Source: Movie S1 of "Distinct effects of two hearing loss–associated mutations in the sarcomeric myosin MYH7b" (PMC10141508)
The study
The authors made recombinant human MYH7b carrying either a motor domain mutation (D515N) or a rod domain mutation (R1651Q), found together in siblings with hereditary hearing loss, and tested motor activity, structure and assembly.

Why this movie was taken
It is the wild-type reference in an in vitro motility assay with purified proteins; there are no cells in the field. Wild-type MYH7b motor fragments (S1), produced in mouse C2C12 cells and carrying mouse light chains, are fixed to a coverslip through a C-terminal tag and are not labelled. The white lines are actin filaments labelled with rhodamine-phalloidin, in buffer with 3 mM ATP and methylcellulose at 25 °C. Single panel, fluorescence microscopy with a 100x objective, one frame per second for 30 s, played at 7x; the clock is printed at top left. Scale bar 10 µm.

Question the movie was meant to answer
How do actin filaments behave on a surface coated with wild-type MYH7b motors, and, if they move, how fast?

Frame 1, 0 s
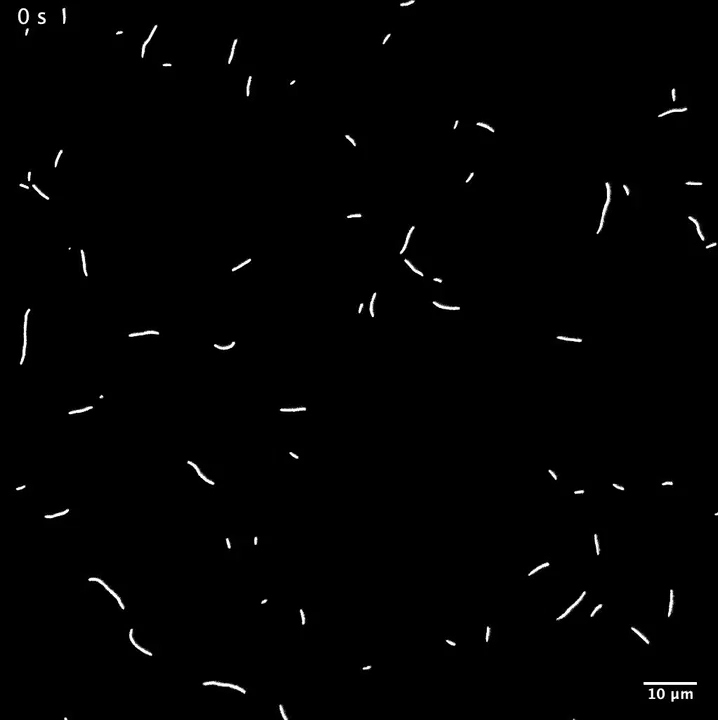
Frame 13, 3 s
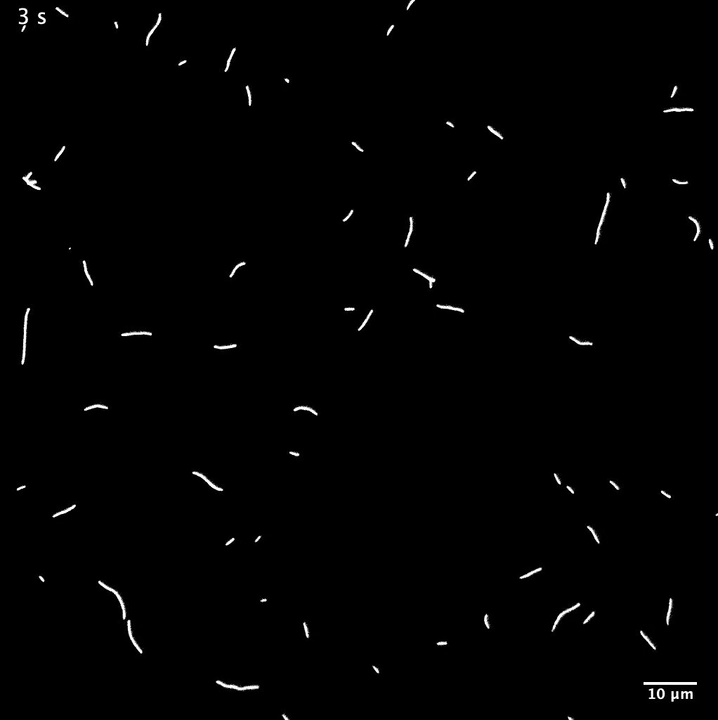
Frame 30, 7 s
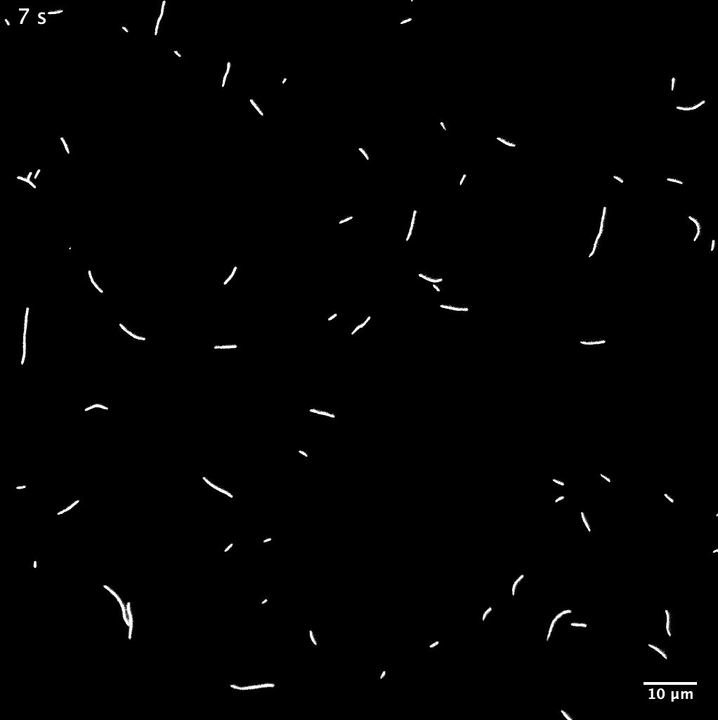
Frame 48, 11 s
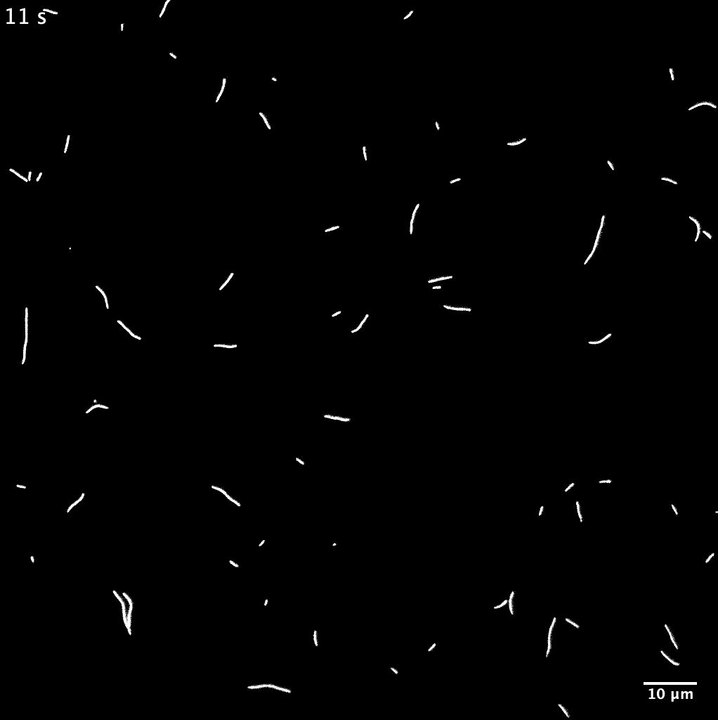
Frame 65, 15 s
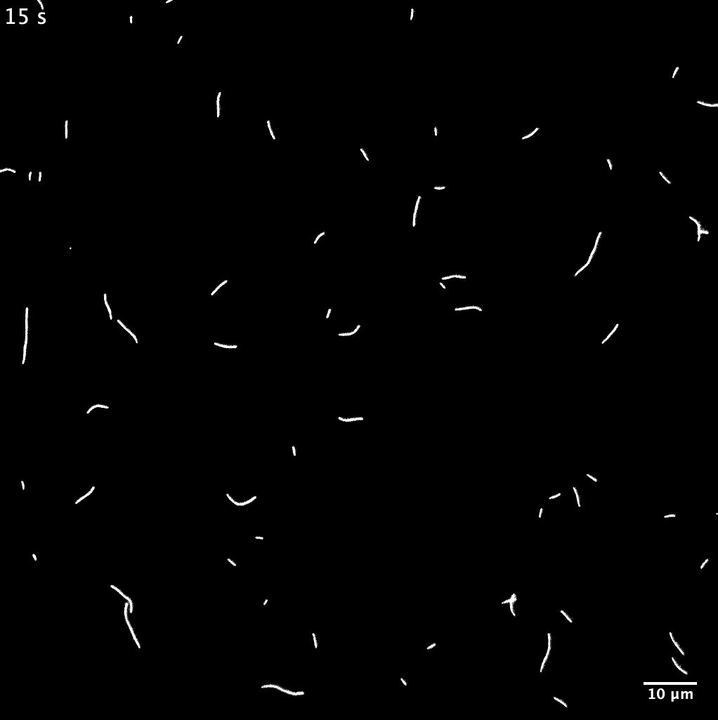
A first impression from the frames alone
Filaments switch between slow creep and full-speed runs, not only between moving and stopped. By eye, the lower central filament advances only about 1-1.5 µm from 1 to 12 s (near 0.1 µm/s). It then runs at about 0.7 µm/s from about 13 s, without obvious bending or a collision at the switch. The upright filament runs at about 0.5 µm/s to 3 s, slows, runs again at about 10-13 s, creeps at about 0.15 µm/s until about 24 s, and returns to about 0.6 µm/s by 30 s. Its running speed is similar each time. A filament held by a rigid pin should stop, so sustained creep suggests a drag that slips: perhaps one or a few heads that release actin slowly and rebind, with active heads still pulling. The notes treat pinning as on or off. If creep and run are separate states, the 0.55 µm/s median over at least 11 s mixes them and understates unhindered speed. A mutant could then change the time spent in each state and leave run speed unchanged.

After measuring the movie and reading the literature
Gliding actin filaments sometimes creep instead of stopping
On a surface of a hearing-loss-related muscle motor protein, 3 of 23 moving actin filaments crept forward at a fraction of normal speed for seconds, but once true stops are set aside the speeds vary gradually rather than switching between two gears.

A head that fails to let go should stop a filament. The first reader claimed that two filaments instead creep and later run, as separate states.

The creep is real, in few filaments. Advance was measured from both ends of each filament in 31 true frames. The lower central filament starts with one fast second, creeps 1.40 µm from 1 to 12 s, then runs at 0.88 µm/s. The upright one passes through 0.57, 0.30, 0.69, 0.16 and 0.51 µm/s. Head and tail move together; a kymograph shows the slope beside another filament's true stop. Stuck WT filaments move at most 0.32 µm in 11 s. Three of 23 moving filaments pass a sustained-creep test, 2 to 4 with other thresholds. Without the two named filaments, slow periods do not exceed shuffled data (p=0.09).

Are creep and run two states? The tests disagree. Over all WT tracks a two-state model beats a graded, slowly varying speed (BIC 255 against 284), but its slow state merges full stops with creep. With the full-stop filaments removed, graded speed wins modestly in WT (216 against 224) and in D515N (42 against 55). The lower filament alone does prefer two levels; the upright one does not. My first argument, from pooled speeds, proved insensitive: it missed 4 of 12 simulated two-state cases. The most defensible reading is a distinct stop state plus graded gliding speed. Sub-second stop-and-go cannot be told from creep at one frame per second. The proposed cause, slow-releasing heads, is untested: no raw fast stack or blocking-actin control is available.

In D515N, 1 of 11 moving filaments passes the creep test, and several slow tracks were excluded. Its moving steps are faster than WT (median 0.82 against 0.69 µm/s) while stops are commoner. This does not support a mutant that leaves run speed unchanged, but it is one field each.

The source paper gives mean velocities only (Figure 2D, Table S3), and its tracking description mentions no pause filter. My WT mean, 0.58, matches its 0.597.

The behaviour is known: a methods paper lists phases of decreased, zero and more variable velocity in this kind of assay, attributes them to random motor distribution, and separates them to recover maximum speed. Non-arresting resistive heads have been modelled. What remains is a small measurement for MYH7b.

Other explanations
1. Creep and run as two discrete states (about 20%). For: all-WT two-state BIC 255 against 387 for one and 284 for graded; lower filament individually. Against: that slow state (0.10±0.12) merges stops with creeps; two levels beat one in only 3 of 20 WT filaments, two of them full-stop cases, and not in the upright one; the graded model wins once stops are removed.
2. Sub-second stop-and-go averaging to creep (about 30% as fine structure; overlaps the others). For: two larger steps (0.36, 0.44 µm) and one of -0.16 within the lower filament's creep. Against: the rest are mostly 0.03-0.19 µm. 1 fps cannot decide.
3. Full stops plus tip fluctuation: excluded for the lower filament (1.4 µm, both ends, against 0.32 µm maximum in stuck WT). The noise floor is worse in D515N (maximum 0.65 µm).
4. Drift or clock jitter: not supported. Stuck filaments stay put; per-frame SD of run speed 0.065 against 0.059 expected.
5. Collision or bending: not seen at the lower filament's switch; not excluded late in the upright's creep.

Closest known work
Nearest: PMC6445948 (opened): gliding is heterogeneous because of random myosin distribution, with 'phases of temporarily decreased velocities, phases of zero velocities, and phases with higher velocity variability', separated to recover maximum speed. Same phenomenon and same consequence. Left as new: only the numbers for MYH7b and the test of graded against two-state speed.
PMC5524339 (opened): long-bound mutant myosin gives pauses and a constant-speed moving phase; pause, not creep.
PMC8560993 (opened): bound heads as 'resistive but nonarresting load', alpha-actinin as frictional load; mechanism, not switching in one filament.
PMC6494787 (opened): dead-head removal changes motile fraction and sometimes speed; no creep state in passages read.
PMC12597268 (opened): high motor density or non-uniform attachment imposes drag.
PMC9800208 (opened): earlier WT MYH7b assay, same mean.

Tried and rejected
Pooled-histogram argument dropped: one Gaussian beat two in WT, but the same test found a simulated two-state case only 8 times of 12, while the time-resolved model found it 12 of 12. WT 3-s means also show a shallow dip at 0.2-0.3 µm/s (10, 6, 17 counts), which favours two states. The all-track shuffle result (p<0.001) includes full stops; for the creep band alone p is about 0.03. Short filaments (under 3.3 µm) and tracks with unstable length were set aside. Segment fitting splits runs too. A check returned nothing; a check failed part-way after its WT results. A coupled-myosin paper recalled from memory was not found and is not used.

